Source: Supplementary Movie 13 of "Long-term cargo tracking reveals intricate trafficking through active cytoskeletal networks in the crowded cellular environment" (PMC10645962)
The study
The authors use interferometric scattering (iSCAT) microscopy, which needs no label, to follow cargos moving inside living COS-7 cells (monkey kidney fibroblast line).

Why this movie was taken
Cells were fed 20-nm fluorescent polystyrene beads, which are taken up into vesicles, so that a cargo could be followed in scattered light and fluorescence together. No drug treatment is mentioned. Three panels, unlabelled; from the text and their appearance they are probably the same area by static-background-removed iSCAT (left, grey: all structures, still or moving), time-differential iSCAT (middle, grey: still objects cancel out; a cargo moving faster than about 200 nm/s appears as a dark and bright pair, pointing from dark to bright along its motion) and bead fluorescence (right, false colour on blue). The printed clock runs from 0.0 to 109.8 s. In the paper iSCAT was recorded at 50 Hz and bead fluorescence at 10 Hz; the movie's own frame interval is not stated. The scale bar's length is not given.

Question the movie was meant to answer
How does a bead-carrying cargo look and move over time in the three views?

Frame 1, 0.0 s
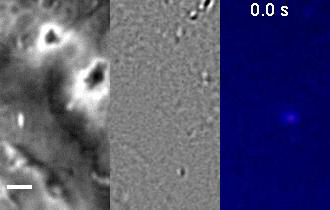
A COS-7 cell moves its internal goods as membrane-bound cargos, which kinesin and dynein haul along microtubules and myosins along actin. Known from other work, endocytosed material passes from early endosomes to late endosomes and lysosomes, and such vesicles alternate between directed runs and pauses, when they lose their motors' grip, face opposing motors, or are held by filaments and neighbouring organelles. Here the cell has swallowed 20-nm fluorescent beads, so a bead-filled vesicle, probably an endosome or lysosome, can be identified by fluorescence while scattering shows the crowd around it. The experiment asks when that cargo runs, when it stalls, and what surrounds it.

At the start, one bead-carrying compartment is clear, a faint fluorescent spot just below the larger of two strongly scattering, dark-centred bodies, whose identity scattering alone cannot give. The time-differential view shows no clear dark-bright pair at the spot's position, so this cargo is probably paused or moving slower than about 200 nm/s. Traffic continues elsewhere: cargos with no clear bead signal at this moment give pairs near the upper edge, beside the larger body, and well below the bead, where a small dark particle matches in the static view. A dim or fast-moving bead load could escape a single frame, so these need not all be bead-free. The cell is transporting actively, and the bead cargo's stillness looks local.

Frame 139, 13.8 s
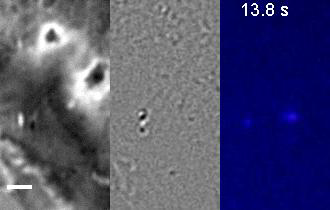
A second bead-carrying vesicle makes two directed runs with a slow phase between them, while the first stays parked with no moving pair at its position, confirming that its stall is local. The runner begins as the mover near the upper edge, where a faint bead signal lies beside it at about 0.6–1.8 s. It dashes into the gap between the two dark-centred bodies from about 2 to 4.2 s, then creeps there until about 7.2 s with weaker time-differential signal. It next covers about 1.3 scale-bar lengths between 8.0 and 9.6 s, slows to less than half that speed, and bends alongside a stationary bright particle. Such a fast-slow-fast sequence on a smooth path suggests microtubule motors overcoming crowding or an obstacle between the bodies; the bend could be a curved filament or a track switch.

In scattering the cargo shows two adjacent bright spots around 4–6 s, moving on together, and later a dark particle trailing a pale tail. It may therefore be two linked vesicles, or one vesicle with a tubule. The switch from bright to dark probably reports a change in height.

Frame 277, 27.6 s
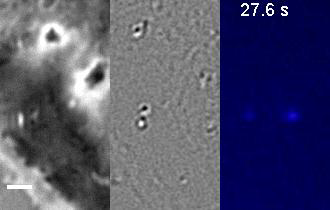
The running bead vesicle stalls beside the stationary bright particle and then reverses, while the first vesicle stays parked. By 16 s the runner has crept closer to that particle and its moving pair has vanished. Its fluorescence then wanders by less than a fifth of a scale-bar length until about 26.4 s, roughly eleven seconds of pause. By 27.6 s the bead signal has moved back toward the dark-centred bodies by about a third of a scale-bar length, with a strong pair along its incoming path. This suggests that the particle or nearby filaments held the cargo until opposing motors pulled it back along the same or a neighbouring microtubule. The motors themselves are unseen.

During the pause the vesicle nearly disappears in scattering although its beads still fluoresce, probably because a height change altered its interference contrast; loss of cargo would not do this. Near the smaller body, an unlabelled cargo also moves.

The bright folds along the cell margin drift inward by about a third of a scale-bar length and merge into one broad band, with featureless cell-free ground appearing outside it. This fits a ruffling edge withdrawing, with retrograde flow probably carrying the folds back; actin itself is unlabelled.

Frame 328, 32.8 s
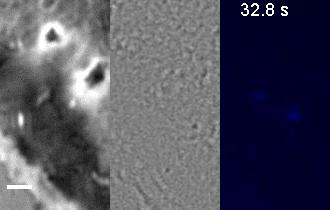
The running vesicle keeps heading back toward the gap between the two dark-centred bodies, but in two short bursts. Its beads shift until 28.4 s, barely move from 29.2 to 31.0 s, then jump about a third of a scale-bar length by 31.8 s. A strong dark-bright pair marks each burst. By 32.8 s the beads have edged further and the pair is gone, so the cargo is pausing or slow again. Continued travel in one direction argues against simple elastic recoil and supports motor-driven reversal, probably with brief holds by nearby filaments or organelles, or while opposing motors compete.

In scattering, a short streak lies beside the beads, along the path. It persists while they rest and moves with them, so it is not motion blur; an attached tubule or second vesicle now seems likelier than height alone.

The unlabelled cargo beside the smaller body also stops and restarts at about the same times, perhaps by chance. The first bead vesicle stays parked. Both bead signals dim together with their background at 32.8 s, so this is not bead loss.

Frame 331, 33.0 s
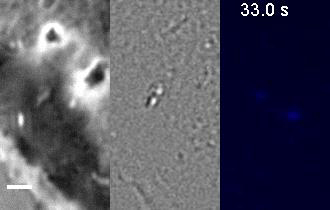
The runner ends its pause abruptly and moves again, showing that its last stop was a hold of about a second or less, not a new anchorage. Within 0.2 s, two adjacent dark-bright pairs appear at its position, where a moment earlier there was no moving signal. Both point toward the side of the larger dark-centred body, broadly its return direction, but the beads and the streak beside them shift barely at all, so this is a small, quick step or the first instant of a run.

Because the two pairs lie along the streak and move together, partly sideways to its length, the streak is probably an elongated carrier or two linked vesicles shifting as one. That strengthens the tubule-or-second-vesicle reading. Motors regaining their grip or a tether letting go could each explain the sudden start; a nudge from a moving filament is also possible.

The first bead vesicle stays parked, while a weaker mover appears above the larger body.

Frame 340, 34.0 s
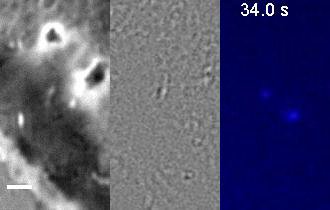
The runner completes a short sideways step rather than starting a long run, then slows again within about a second. Its beads and the streak beside them shift together toward the larger dark-centred body, by roughly a fifth of a scale-bar length. The two moving pairs merge by 33.4 s into one long pair running the length of the streak, which stays strong to 33.6 s and has nearly faded by 34.0 s. The streak also turns more upright as it moves.

The elongated carrier, or linked vesicles, therefore swings broadside as a unit. A tubule pulled along its own axis would not do this, so the step weakens simple hauling along a track parallel to the streak. Probably a bending microtubule carried it, or motors pulled it across while a hold elsewhere made it pivot; neither is visible.

A small cargo near the lower cell margin also jumps at 33.4 s and then quiets. The first bead vesicle stays parked. Both bead signals and their background brighten together, so this is not added beads.

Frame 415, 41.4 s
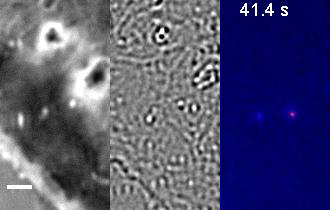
The runner reverses a second time, heading away from the dark-centred bodies and back toward the side where it stalled earlier. Its beads cover almost one scale-bar length by 41.4 s, over half of that by 36.4 s, then advance in smaller steps and barely shift after about 39.2 s. Strong moving pairs at 35.2 and 38.8 s, with weak or no signal at 36.4, 37.6 and 40.2 s, suggest bursts separated by slow phases. A second reversal fits opposing motors alternating on one cargo, probably against drag from crowding; one-way delivery fits less well.

The scattering streak stands upright and is still long at 36.4 s, then shortens by more than a third around 38.8–39.2 s, as the last burst ends, and stays a short oblique streak. The carrier probably tilts out of the focal plane, or a tubule retracts. Meanwhile the cell margin withdraws slowly, by about a quarter of a scale-bar length.

At 41.2–41.4 s even fixed bodies and the cell margin appear in the time-differential view, so a focus or stage disturbance is likelier than cell-wide transport. The parked vesicle's sudden brightening coincides with it and is not evidence of gained beads.

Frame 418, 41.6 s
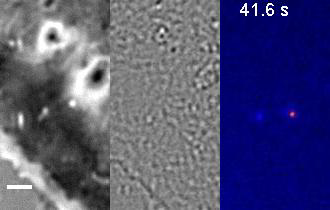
The running vesicle rests and the first bead vesicle stays parked: neither bead signal shifts over this 0.2 s, and the runner has only a weak residue in the time-differential view, not a clear dark-bright pair. The outlines of the two dark-centred bodies and the cell margin fade together there, confirming that the previous burst was not cell-wide transport. The bodies' dark cores look crisper and the parked beads remain bright, so the disturbance was probably a focus step that has not reversed, and it still says nothing about gained beads.

The new focus also tests the runner's structure. Its short oblique streak was already there before the step and keeps the same length and tilt across it, only growing sharper and brighter. A focus step of this size therefore does not change the carrier's visible form, which makes defocus a weaker explanation for its earlier shortening. A tilt of the carrier or a retracting tubule remains possible, and one 0.2-s interval cannot separate them.

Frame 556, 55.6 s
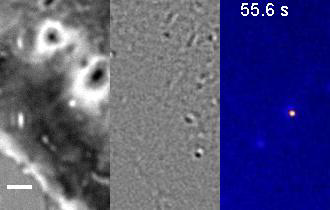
The bead-carrying runner makes another run, this time toward the cell margin, then stalls and recoils. Its beads shift little until 44.0 s and cover about 1.2 scale-bar lengths by 49.4 s. The carrier swings upright and then tilts the other way, so it travels lengthwise rather than broadside, probably engaging a differently oriented filament; the filament is unseen.

Scattering resolves two spots by 45.0 s, and at 46.4 and 48.6 s two dark-bright pairs in tandem point the same way. This favours two linked vesicles over a single tubule, with the beads probably in the trailing one, though a tubule with swollen ends remains possible. By 50.0 s both pairs have flipped, and by about 51 s the beads have slipped back more than a quarter of a scale-bar length before settling partly forward again; no pair remains at 53.2 s. Such a recoil suggests an elastic tether or opposing motors at the stall.

Beside the smaller body, one of two neighbouring unlabelled particles departs by 53.6 s while the other stays. The margin keeps withdrawing, by about another fifth of a scale-bar length, too slowly to give strong moving signals. The first bead vesicle remains parked.

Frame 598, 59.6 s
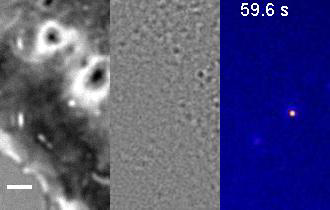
The runner gives up its stall near the margin and backs away in small steps, bead-carrying end first. Its two scattering spots move together along the line joining them, and the beads retreat by roughly a fifth of a scale-bar length. At 56.2 s both spots give strong pairs pointing away from their last run. The signal weakens by 56.8 s and is gone by 57.6 s. A pair at the bead end returns at 58.4 s, fades by 59.0 s, and is absent at 59.6 s.

The spots keep nearly the same spacing through these steps, which supports two coupled vesicles, though a tubule with swollen ends would behave the same way. Repeated starts and stops fit motors pulling against a hold or opposing motors, and elastic recoil could explain the first step alone.

The first bead vesicle stays parked while unlabelled cargos below it fall quiet. At the margin, the inner side of the bright band fades into patches while the outer edge barely shifts, so the edge is probably changing thickness or height, with its withdrawal nearly at a halt. The lack of a moving signal there says little, since slow withdrawal would give none.

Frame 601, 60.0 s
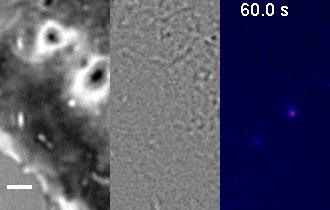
The bead-carrying runner continues its rest near the margin, and the first bead vesicle stays parked. Over 0.4 s neither bead signal shifts, the runner's two scattering spots keep their spacing and tilt, and no clear dark-bright pair forms at either cargo. The latest backward step has therefore not grown into a sustained run, which fits a cargo still held, or pulled by balanced opposing motors, though so short a pause cannot tell these apart.

Elsewhere the cell keeps moving material: small signals appear above the larger dark-centred body and beside the smaller one at 60.0 s. A faint thin line also crosses below the smaller body toward the gap between them. It may be a filament or tubular organelle shifting sideways, but one appearance is weak evidence.

Both bead signals dim with their background by 59.8 s while scattering stays equally sharp, so this is probably an illumination or display change, not bead loss or defocus.

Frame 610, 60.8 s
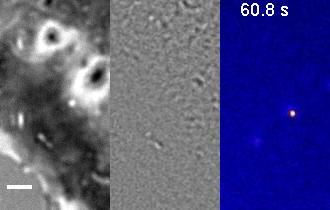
The runner's hold near the margin begins to give way, after roughly two seconds without a clear moving pair since 59.0 s. A weak moving signal appears at its bead-side spot at 60.6 s, and by 60.8 s both scattering spots give clear signals. The beads and the spots' spacing still hardly change, so this is a tiny step or the first instant of a run, and its direction is not yet readable.

The bead-side spot shows signal first and its partner follows within about 0.2 s, as expected if motors or a released tether tug one vesicle and a link passes the pull on. A nearby filament moving both is also possible.

The first bead vesicle stays parked. Its sharp brightening comes with a brighter background and a brighter runner, so it does not show gained beads. Small signals continue around the larger body, but the thin line I noted at 60.0 s does not recur, so I would not rely on it as a moving filament.

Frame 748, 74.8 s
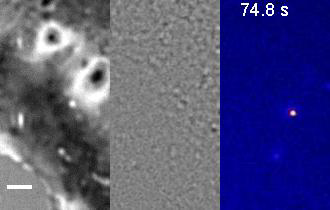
The linked carrier turns its small start into another run, reversing the backward steps: the bead-free partner now leads and the vesicle with the beads follows, roughly along the cell margin. Its beads cover about one scale-bar length, mostly between 63.2 and 65.6 s, then creep to a near halt by 67.8 s. Dark-bright pairs at 63.2 and 65.6 s agree in direction with that travel, which fits motors regaining the upper hand on a filament, though a filament carrying both vesicles remains possible.

The new stall is not rigid. At 69.0–69.4 s both spots give flipped pairs, pointing back along the run; by 70.0 s strong pairs point forward again, with weaker ones at 72.4 s. The beads make hardly any net movement meanwhile, so the carrier jerks back and forth in place, as an elastic hold or opposing motors would allow. Its two spots merge into a short streak during the run, then separate again at a steeper tilt and closer spacing by 74.8 s; the link is probably flexible, although height may alter the apparent spacing.

The first bead vesicle stays parked while unlabelled cargos move intermittently around both dark-centred bodies.

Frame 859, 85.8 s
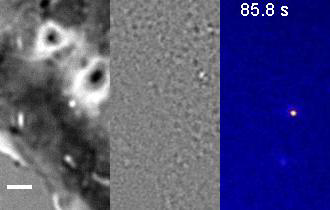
The linked carrier's stall near the margin turns into a slow, jerky forward creep, and then it nearly stops again. Its beads advance by about 0.4 scale-bar length in 11 s, with most of this before 80.2 s. They move roughly along the carrier's own axis and the margin. Both scattering spots give forward pairs at 78.4 s, strong flipped pairs at 79.0–79.2 s, and forward pairs again by 80.0 s; mainly the bead side signals at 80.2 s, and a weak trace remains at 82.0 s. A brief backward jerk within a forward pull fits motors working against a springy tether, or opposing motors. Slow drift of the surrounding actin could add to the net advance but would not reverse so quickly. The spots merge into a streak with a bright end, again suggesting a flexible link, though height or focus may alter this.

The margin is active too: thin moving lines appear along it from 80.2 to 84.0 s as its patches smooth out and a curved edge emerges, probably small ruffles. The first bead vesicle stays parked, while a strong unlabelled mover passes above the larger body at 84.0 s.

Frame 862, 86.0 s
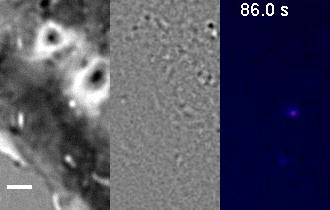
The cell's two bead cargos stay at rest while other cargo traffic picks up around the dark-centred bodies. Neither bead signal shifts over this 0.2 s, and the linked carrier keeps its tilt and bright end in scattering. Only a weak trace appears at the carrier in the time-differential view, so it may be jiggling against its hold; nothing yet shows a new run.

Above the larger body, an unlabelled cargo gives a strong pair, dark end farther away, so it is moving toward that body, probably hauled by motors. Fine moving texture also appears across the cytoplasm around and between the bodies, while the cell margin stays quiet. That could be small organelles and filaments jostling together in this thicker region, but a slight focus jitter could add to it, and one appearance cannot settle this.

Both bead signals dim with their background while scattering stays equally sharp, so this is not bead loss.

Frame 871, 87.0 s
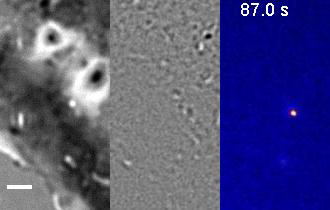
The cell hauls an unlabelled cargo past the larger dark-centred body while both bead cargos stay put. This mover first heads toward the body, turns sideways by 86.6 s as its pair swings round, then continues obliquely toward the gap between the bodies, covering about half a scale-bar length in a second. Its strong, unbroken signal fits motor-driven travel along a curved filament or a switch between tracks. No bead spot follows it, so it carries no detectable beads.

The linked carrier gives a weak flicker at 86.2 s that fades without moving its beads, so it still looks held. By 87.0 s small moving signals form a loose row from below the larger body past the parked vesicle, whose beads do not shift; small organelles or a filament may be stirring beside it. The fine texture keeps changing while fixed outlines stay cancelled, which favours local jostling over focus jitter. The parked beads' sudden brightening comes with a brighter background, so it does not show gained beads.

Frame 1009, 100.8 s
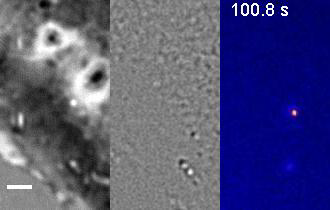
The linked carrier creeps onward in steps along its own axis, still with its bead-free partner in front and the bead-carrying vesicle behind. Its beads advance about a third of a scale-bar length, pause between 94.0 and 96.2 s, when its pairs briefly flip, then gain most of the distance by 100.8 s. At 100.8 s tandem dark-bright pairs point the same way as this travel. Repeated pull and slow gain fit motors working against drag or an imperfect tether; slow actin flow could contribute, though the pauses make it a weaker explanation. The two vesicles' coupling persists, and the first bead vesicle stays parked.

The unlabelled cargo last seen above the larger body probably passes through the gap by 89.2 s and emerges below it by 91.6 s, near the runner's earlier outward route, which hints at a shared or neighbouring track. Another mover appears beside the carrier at 89.2 and 94.0 s.

The upper stretch of the margin creeps outward by about a fifth of a scale-bar length, reversing part of its earlier withdrawal. Near the lower end, the curved edge gives way to patches by 100.8 s, after thin moving lines at 91.6 and 96.2 s, probably a ruffle flattening, with slight local withdrawal.

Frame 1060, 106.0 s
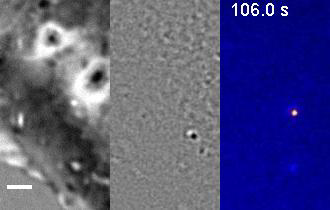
The linked carrier completes its latest step and returns to a held state, still close to the margin. Its beads advance by about a tenth of a scale-bar length by 101.6 s, when the strong tandem pairs have vanished, then hardly shift. A weak signal returns at 102.4 s without a clear further advance. This again fits motors pulling briefly against drag or a tether, with long holds arguing against steady actin flow. The carrier looks shorter and rounder in scattering by 106.0 s, probably from tilt, height or a flexible link.

Between the carrier and the parked first vesicle, an unlabelled mover at 106.0 s points toward the upper margin side, opposite to one seen there at 100.8 s. This could be one cargo reversing or two cargos sharing a crowded route; the frames do not link them.

Thin moving lines appear along the margin at 104.2–105.0 s, and a curved edge re-forms by 106.0 s. Its loss therefore looks reversible, favouring a fluctuating ruffle over lasting flattening.

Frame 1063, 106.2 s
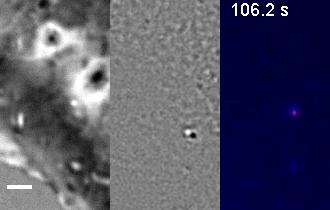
The cell keeps hauling the unlabelled cargo between the parked vesicle and the linked carrier, while both bead-carrying cargos stay put. Over 0.2 s this mover keeps a strong dark-bright pair and shifts slightly in the direction the pair points, now running a little more across the cytoplasm than before. Sustained, directed motion favours motor-driven travel along a filament over a random jiggle, though so short an interval cannot exclude a brief tug. No bead spot accompanies it, so it carries no detectable beads. The weaker moving signal behind it has faded, so any neighbouring cargo there has slowed.

The linked carrier shows at most a faint trace in the time-differential view and its beads do not move, so it still appears held. The margin's curved edge persists without moving lines, as if the ruffle is briefly at rest. Both bead signals dim sharply with their background while scattering stays sharp, which does not indicate bead loss.

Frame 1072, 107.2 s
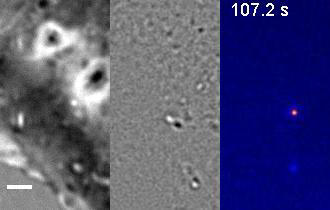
The cell turns the unlabelled cargo's short move into a sustained, accelerating run toward the upper margin side, while the linked carrier only jolts. The unlabelled cargo covers about 0.8 scale-bar lengths in one second along a nearly straight path, with larger steps after 106.4 s and an unbroken dark-bright pair. This supports motor-driven hauling along a filament, probably a microtubule, over a brief tug.

The linked carrier gives a strong pair at 106.6–106.8 s, pointing toward the lower margin, but its scattering shifts only slightly, its beads hardly at all, and only a weak trace remains by 107.0 s. Such a brief pull fits motors straining against a hold. A separate moving signal then appears closer to the margin. Signals had already flickered at that spot near 104.4 and 105.6 s, before the jolt, so it is probably a neighbouring particle or filament with its own intermittent motion, which the jolt may have nudged, rather than something freshly released by the carrier.

The first bead vesicle stays parked. Both bead signals brighten with their background at 107.2 s, so neither vesicle has evidently gained beads.

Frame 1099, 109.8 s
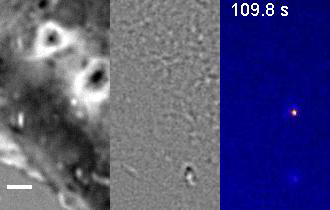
The linked carrier breaks its hold and advances toward the lower margin, the direction of its earlier jolt. Its beads barely move until 108.0 s, then gain about 0.4 scale-bar length by 109.8 s, fastest between 108.0 and 108.8 s. A strong dark-bright pair at 109.4 s points the same way, fitting motors overcoming drag or a tether.

The signal nearer the margin first pointed away from the carrier, but at 108.2–108.4 s it points back while the carrier moves toward it. Such back-and-forth in one place favours a held particle, tubule end or filament, perhaps elastically coupled to the carrier, over a vesicle travelling away. The carrier then lengthens into a streak, and its beads shift more than its brightest scattering spot, so it probably also pivots or stretches.

The unlabelled cargo slows by 107.6 s and shows no pair at 108.0 s, ending its run. Another, above the larger body, flips direction and quiets, as if under opposing pulls. The first bead vesicle remains parked to the movie's end: within one cell, bead cargos can stay anchored or alternate between runs, reversals and strained holds.

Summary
A COS-7 cell takes up the beads into vesicles, which motors then haul or crowding and tethers hold. Motors, filaments and tethers are unseen here, so these causes are inferred from motion. One bead vesicle stayed parked near the larger dark-centred body throughout, with a net shift of only about a fifth of a scale-bar length. A second came from the upper edge, ran into and out of the gap between the two bodies (2–13.8 s, with a slow phase at 4.4–7.2 s), paused for about eleven seconds beside a stationary particle, and reversed by 27.6 s. It swung sideways at 33–34 s, reversed again by 41.4 s, and ran toward the margin by 49.4 s, where it recoiled by more than a quarter of a scale-bar length. It then backed off in small steps (56–59 s), reversed once more and ran along the margin (63–66 s), and crept onward in short pulls broken by brief backward jerks (69, 79, 96 s). A final advance at 108–109.8 s followed a jolt at 106.6 s that moved the beads hardly at all. This pattern fits motors repeatedly working against drag, opposing motors or a springy hold; in a purified system, vesicles carrying dynein and a kinesin-3 run, pause and reverse without other regulators (PMC10662051). Unlabelled cargos kept moving meanwhile, including one making a nearly straight run at 106–107 s, so the bead vesicles' stalls were local rather than cell-wide.

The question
The movie answers this partly, though its description of motion is clear. In fluorescence the cargo is one moving spot (34.0, 60.0, 87.0, 109.8 s). In static scattering it is a streak, two spots or a compact spot, set among other structures. In time-differential scattering it gives dark-bright pairs during bursts (31.8, 46.4, 65.6, 109.4 s) and little or nothing during holds (60.0 s). Moving pairs with hardly any net bead travel (69–70, 79, 106.6 s) show motion that slow bead displacement alone would miss. What stops or reverses the cargo is not shown. The beads keep a similar small offset from the brighter scattering spot while the partner's position varies, which fits beads in that spot with slightly misaligned panels, though alignment was not independently checked.

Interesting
1. The runner seems to be two coupled vesicles, or a tubule with swollen ends: two spots, seen as early as 4–6 s and again from 45 s, move together and later merge and separate. Coupling could let one compartment carry another. The study describes paired cargos as common and stable, and another of its movies follows a cargo trimer that becomes a pair. I am fairly sure of coupling, less of its form. Aligned two-colour endosome and lysosome imaging, then electron microscopy of the same carrier, would test it.

2. Two bead cargos in one cell behave differently: one anchored, one reversing. This could reflect maturation stage, motor load or local tethering; tethering to the endoplasmic reticulum by SNX19 restricts endolysosome motion in other work (PMC8316374). The difference is clear, its cause a guess; the parked beads' lasting brightening began with the focus step at 41.2 s. Rab5, Rab7 and LAMP1 markers, with SNX19 depletion, dynein inhibition or mild actin or microtubule disruption, could separate these.

3. The cell margin withdraws: its folds drift inward from the start, and the outer edge retreats by about 0.8 scale-bar length between 26 and 50 s, then nearly halts and partly re-extends along its upper stretch after about 88 s. The runner arrives near the margin as the retreat slows, perhaps by chance. Edge changes might alter nearby cargo holds. The retreat is clear, its cause and any effect on the cargo are guesses; membrane and actin labels with Rac or Arp2/3 inhibition would test it.

